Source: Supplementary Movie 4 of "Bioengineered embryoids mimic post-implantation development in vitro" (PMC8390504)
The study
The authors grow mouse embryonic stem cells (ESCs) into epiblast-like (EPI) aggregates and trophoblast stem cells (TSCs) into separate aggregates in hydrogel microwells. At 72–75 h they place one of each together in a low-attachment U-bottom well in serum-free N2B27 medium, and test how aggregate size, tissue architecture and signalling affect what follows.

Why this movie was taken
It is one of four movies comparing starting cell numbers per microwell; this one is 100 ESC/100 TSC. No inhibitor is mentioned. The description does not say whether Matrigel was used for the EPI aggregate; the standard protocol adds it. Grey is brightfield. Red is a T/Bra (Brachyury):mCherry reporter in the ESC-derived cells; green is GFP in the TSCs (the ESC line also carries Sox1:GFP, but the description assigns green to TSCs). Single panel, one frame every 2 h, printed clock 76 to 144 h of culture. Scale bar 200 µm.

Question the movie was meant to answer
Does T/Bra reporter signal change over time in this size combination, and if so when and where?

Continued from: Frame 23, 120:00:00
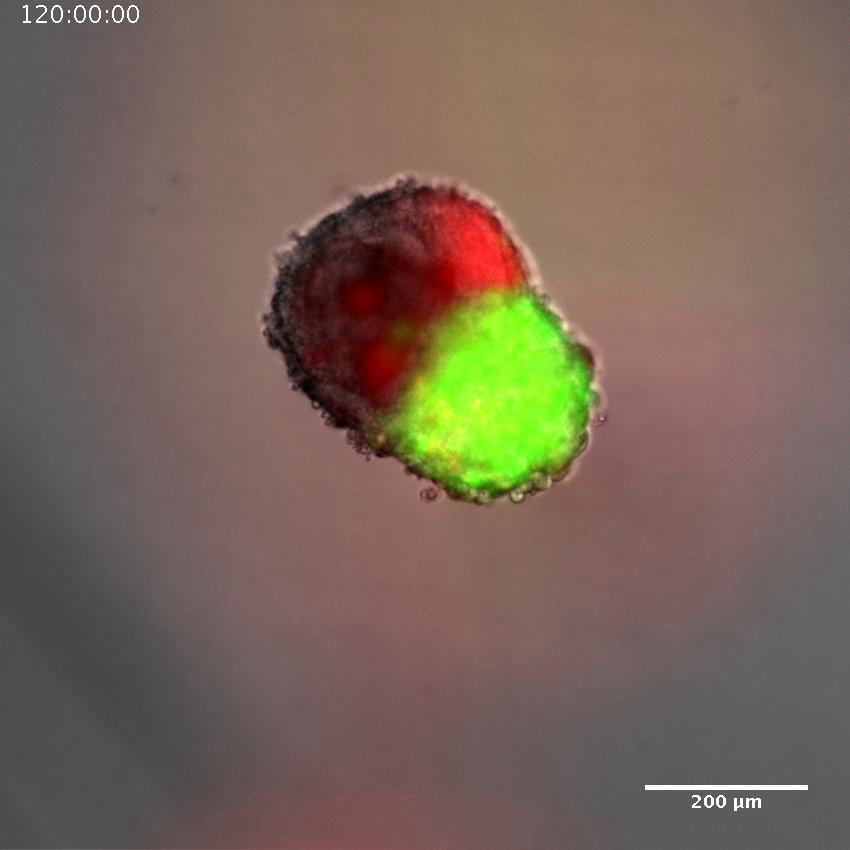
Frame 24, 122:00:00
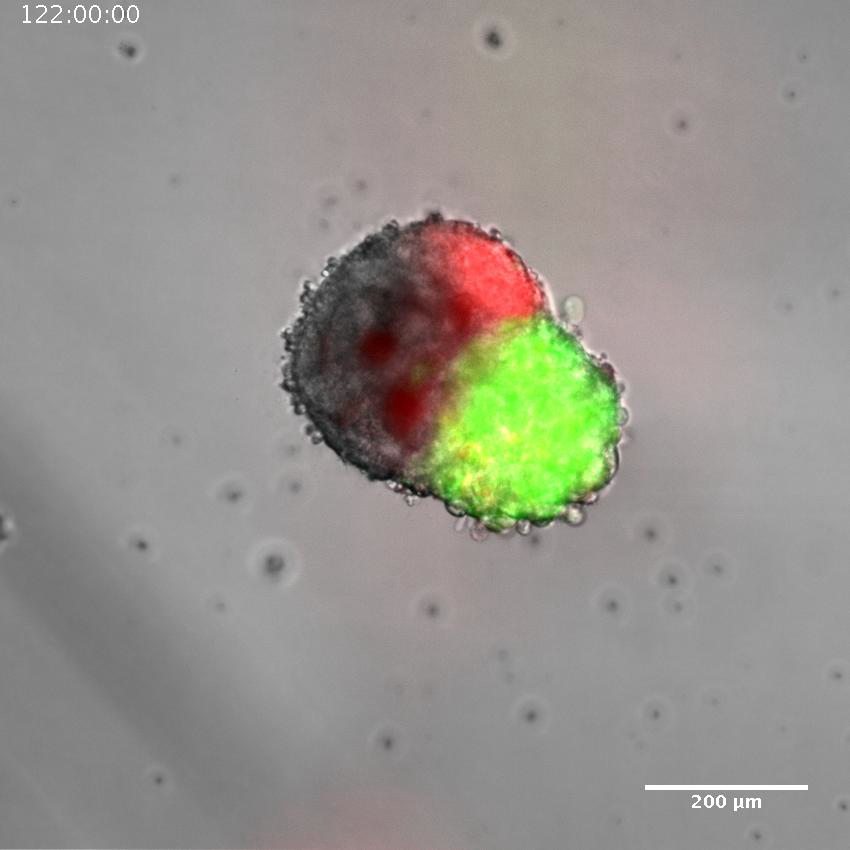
The EPI tissue is maintaining its one-sided T/Bra domain, so the strong signal at 120 h was not a passing flash or haze. The surrounding haze has dropped sharply, yet the domain stays strong in the same wall, at one end of the TSC interface and opposite the T/Bra-channel specks. It dims slightly along with TSC GFP, which points to a brighter image at 120 h rather than loss of reporter. The far wall, now almost free of tint, looks T/Bra-negative. A softer edge of signal may reach 15–20 µm further along the wall away from the TSCs. That could be more cells beginning to express the reporter, but a focus change could also explain it, so I would not call it spread yet.

The central spot and interface patch remain, dimmer, compact and dark, as expected of core debris or deeper cells, and the faint GFP patch inside the EPI tissue also persists.

Rounded cells now stand out around the EPI outline, and a swollen sphere lies beside the junction near the T/Bra domain. Many particles have appeared in the medium. Medium handling and refocusing probably made these more visible, so they do not show a new burst of cell death.

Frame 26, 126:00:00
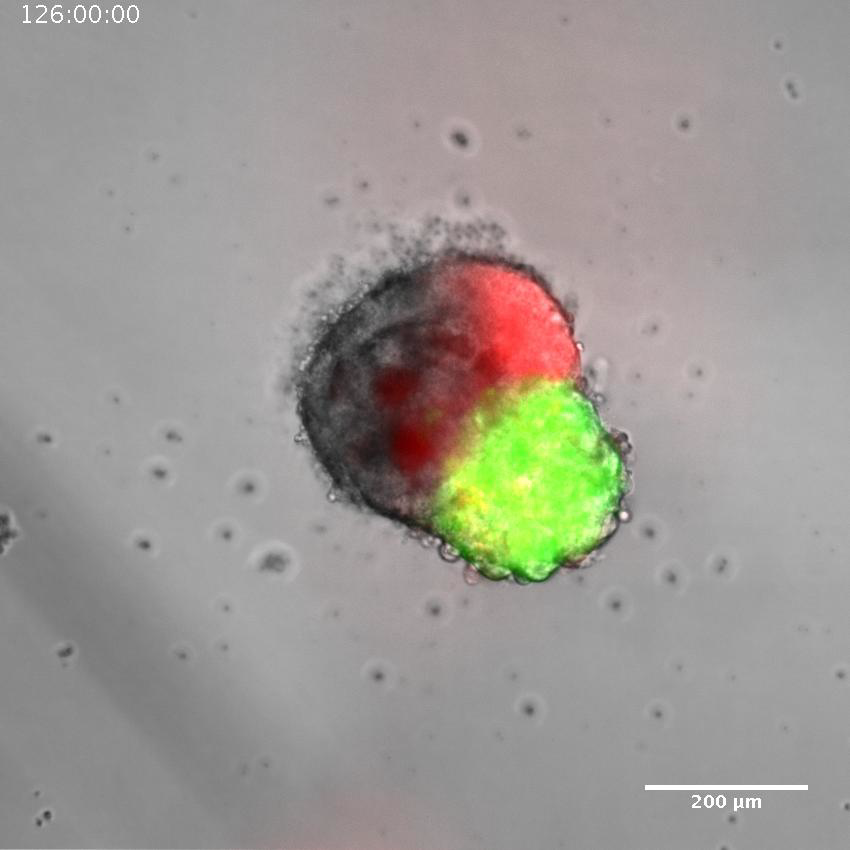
The EPI tissue is enlarging its T/Bra domain, mainly by pushing it outward. From 124 h the T/Bra-positive wall bulges at the TSC junction, reopening a notch that fusion had flattened, and by 126 h the domain measures roughly 140 by 150 µm. Its edge facing the T/Bra-negative wall barely advances, so the softer edge at 122 h was not the start of clear spread along the wall. Proliferation, lower adhesion to the TSCs or an early loosening of the epithelium could each cause the bulge. Brachyury-positive cells undergo EMT in the embryo's streak, but no cells are seen leaving here.

Over the T/Bra-negative wall, the rounded coat lifts into a cloud of small particles, exposing a smoother outline. This is probably shed cells or debris, perhaps held in residual matrix. The inner contour seen at 118 h is clear again beneath that wall, supporting an epithelial layer around a cavity or core. The central spot and interface patch stay compact, unlike the growing domain.

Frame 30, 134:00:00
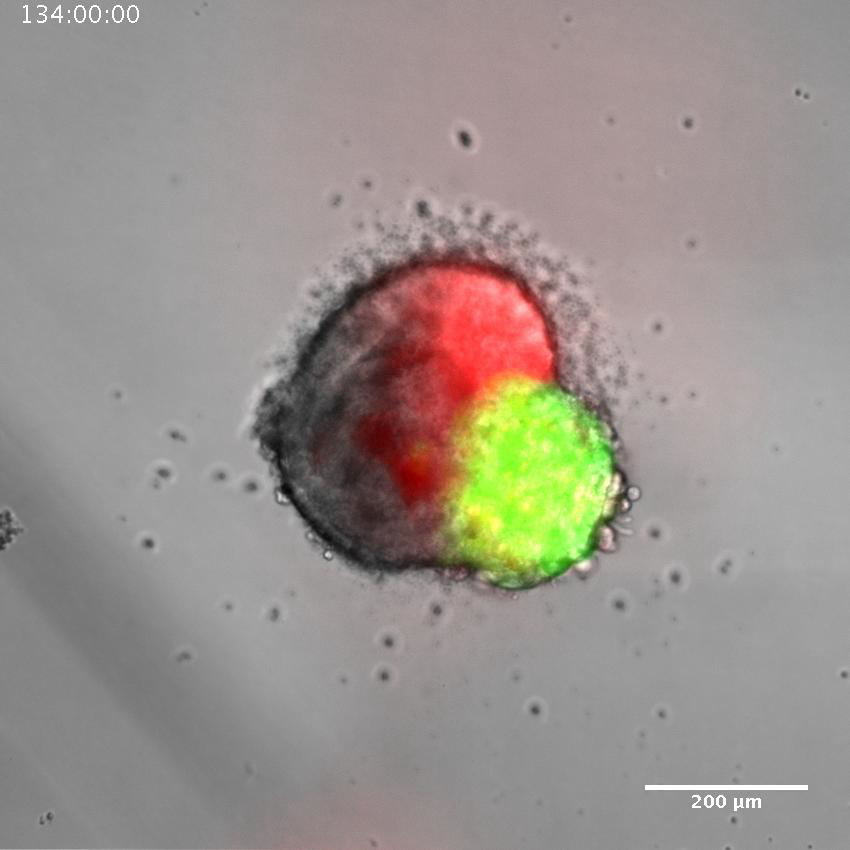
The EPI tissue is outgrowing the TSCs while its T/Bra domain enlarges and stays polarised. It lengthens along the interface from about 350 to 400 µm; both ends bulge past the TSCs, and the T/Bra-negative shoulder beside the T/Bra-channel specks rounds out most visibly. The TSC mass changes little. Proliferation or cavity swelling could drive this. Because both ends push outward, the bulge at 126 h need not reflect streak-like behaviour specific to T/Bra-positive cells.

The brightest part of the T/Bra domain grows by about half in area, from roughly 95 to 145 µm across its narrow dimension, while TSC GFP and background haze stay steady, so this is not simply a brighter image. Its far edge advances inward, and a dimmer signal beside it strengthens along the TSC interface until it meets the inner patches. More EPI cells near the TSCs may be joining, or T/Bra-positive cells dividing; small turns of the pair could add some overlap. The far wall stays dark, arguing against global activation.

Shed particles now surround the T/Bra side too, over a smooth, intact-looking outline. They carry no obvious T/Bra signal, so they look like debris rather than escaping mesoderm.

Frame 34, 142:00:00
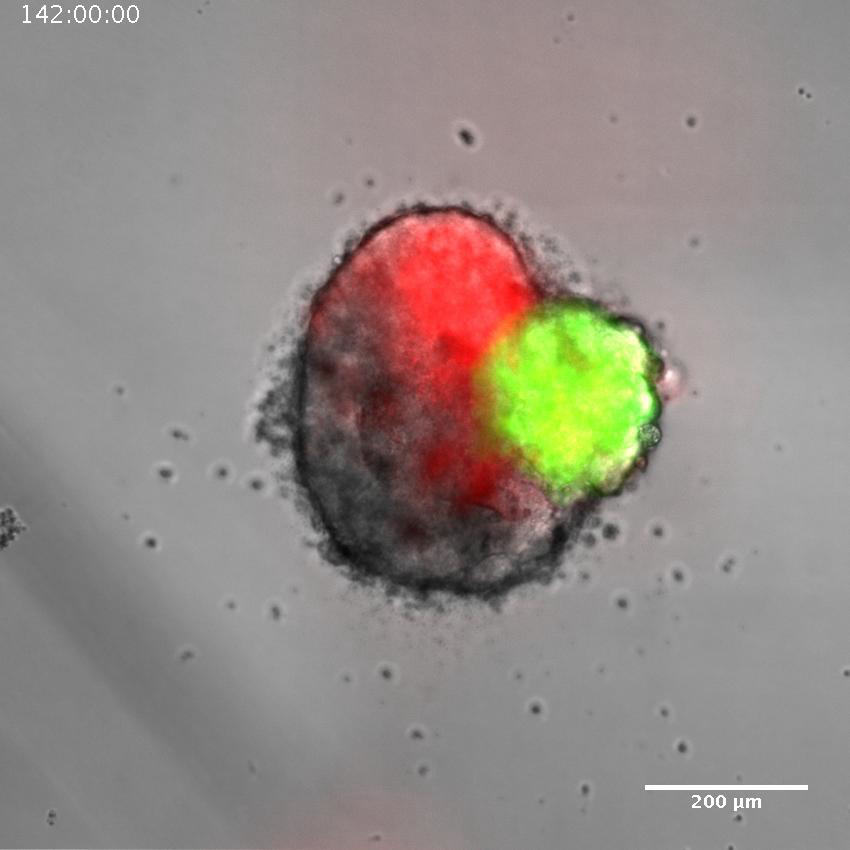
The EPI tissue keeps elongating past the TSCs while its T/Bra domain enlarges at one end. It lengthens from about 400 to 440 µm by 138 h, pauses, then reaches about 475 µm at 142 h, while the TSC mass stays roughly constant. The pair turns about 25–30° in the last 2 h, so part of that final gain may be a better view. Proliferation, cavity swelling or rearranging cells could drive the growth.

The strong T/Bra domain widens from about 150 to 170–185 µm. About half of its gain in area is visible by 138–140 h, before the large turn and while TSC GFP is steady. That favours more T/Bra-positive cells, by division or recruitment, over overlap alone; the rest comes as the pair turns and GFP brightens too, so it is less secure. Dimmer signal now extends along the adjoining wall and TSC interface as far as the inner patches, but the opposite wall stays dark, so polarity holds.

A pale, creased area emerges at the opposite junction. It may be folded epithelium exposed by turning. No T/Bra-positive cells are seen leaving; a faintly tinted body off the outer TSC edge, far from the domain, is probably a dying cell.

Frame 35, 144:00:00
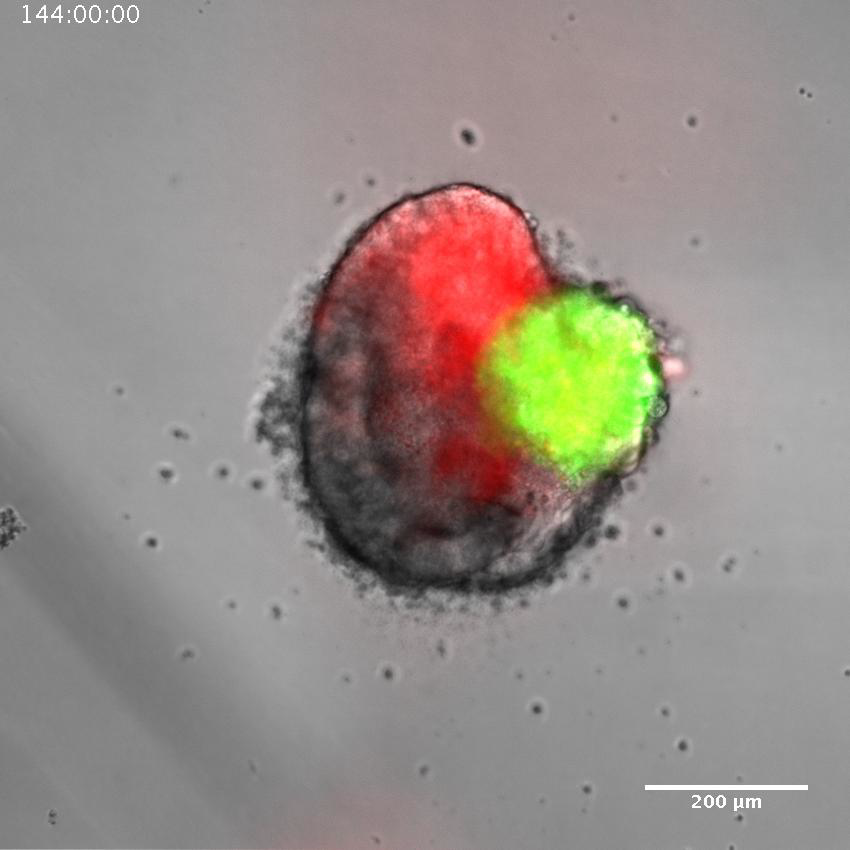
The EPI tissue ends the movie still polarised, and its T/Bra-positive end is the part pushing out now. It lengthens from about 475 to 500 µm, nearly all at that end, and the notch beside the TSCs deepens. The strong T/Bra domain stays about 170 µm wide. The new outline lies over a smooth, paler rim, 30-40 µm thick and faintly striped across its depth, with weaker T/Bra signal. This resembles columnar epithelium stretched over a deeper T/Bra-rich mass. Ingressing mesoderm could sit that way, but a slight turn and focus change would also expose such a rim, and no cells visibly leave.

The inner contour beneath the T/Bra-negative wall is clear again, now about 75-80 µm deep, through thickening or a different optical section. The creased tissue persists at the opposite junction, so it was not a passing effect.

Overall, reporter signal rises weakly in the wall at one end of the TSC interface from about 108–110 h, is plainly one-sided by 112–118 h, looks strong from 120 h, then enlarges without spreading throughout.

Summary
Mouse EPI tissue and TSCs joined into one body, and the EPI tissue gradually switched on T/Bra at one end of their interface. In the embryo, extraembryonic ectoderm supplies BMP4 and the proteases that activate epiblast Nodal (PMC10418709), which with Wnt trigger Brachyury. Similar signalling is probable here but was not measured; ESC aggregates can also polarise T/Bra without extraembryonic tissue (PMC5702072), so TSCs may bias the response rather than cause it. From 76 to 96 h, adhesion widened the contact from about 70 to 190–200 µm, while the GFP boundary stayed mostly sharp. At 98 h TSCs formed thin strips over the EPI flanks, which were nearly gone by 110 h. The EPI tissue meanwhile grew and smoothed into what looks like an epithelium around a cavity or core. T/Bra rose weakly in its wall at one end of the interface from about 108–110 h and stood out as a strong domain of about 110 by 130 µm at 120 h. The EPI tissue then elongated to about 500 µm by 144 h while the TSC mass barely changed. The T/Bra-positive end bulged outward and the opposite wall stayed mostly dark, so polarity held. No T/Bra-positive cells were seen leaving.

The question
Yes, T/Bra signal changes, and the movie answers both where and roughly when. There is no wall domain from 76 to about 104 h. Compact patches in the core and near the TSCs appear by 84–88 h, but they coincide with dark clumps and outlast the later onset, so they may be autofluorescent debris. True one-sided signal rises in the wall at one end of the TSC interface from about 108–110 h, exceeds the neighbouring haze from 112 h, and keeps growing to 118 h while the mirror-image end stays dim. It looks abruptly stronger at 120 h, but the pair flipped and the image brightened then; a sister structure from 100 ESC/25 TSC, with similar gradual onset, shows a comparable step. The domain persists when haze drops at 122 h, reaches about 150 µm at 126 h and grows further to about 170 µm by 144 h, with dimmer signal beside it. mCherry maturation adds a lag, and this is one structure in one focal plane.

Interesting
First, EPI tissue outgrows the TSCs, which stay nearly constant in size and shed swollen cells. N2B27 lacks added FGF4, and TSCs start to differentiate without it (PMC10418709), so they may differentiate or die here. The size difference is fairly certain, the cause is not. Staining for CDX2, EOMES, cleaved caspase-3 and EdU, with and without FGF4/heparin, would test this.

Second, the T/Bra-positive end pushes out over a paler, striped rim and deepens the notch with the TSCs. Mesoderm may be accumulating under an epithelium, or the tissue may simply be growing; confidence is low, because the other end also bulged earlier. Optical sections stained for E-cadherin, SNAIL and laminin, plus single-cell tracking, would separate these.

Third, TSCs covered the EPI flanks only briefly. Matrix or adhesion may permit spreading and later fail to hold it; confidence is moderate that coverage was lost, low on why. Light-sheet imaging of membrane-labelled TSCs, with laminin staining or integrin blocking, would show whether cells retract, detach or die.

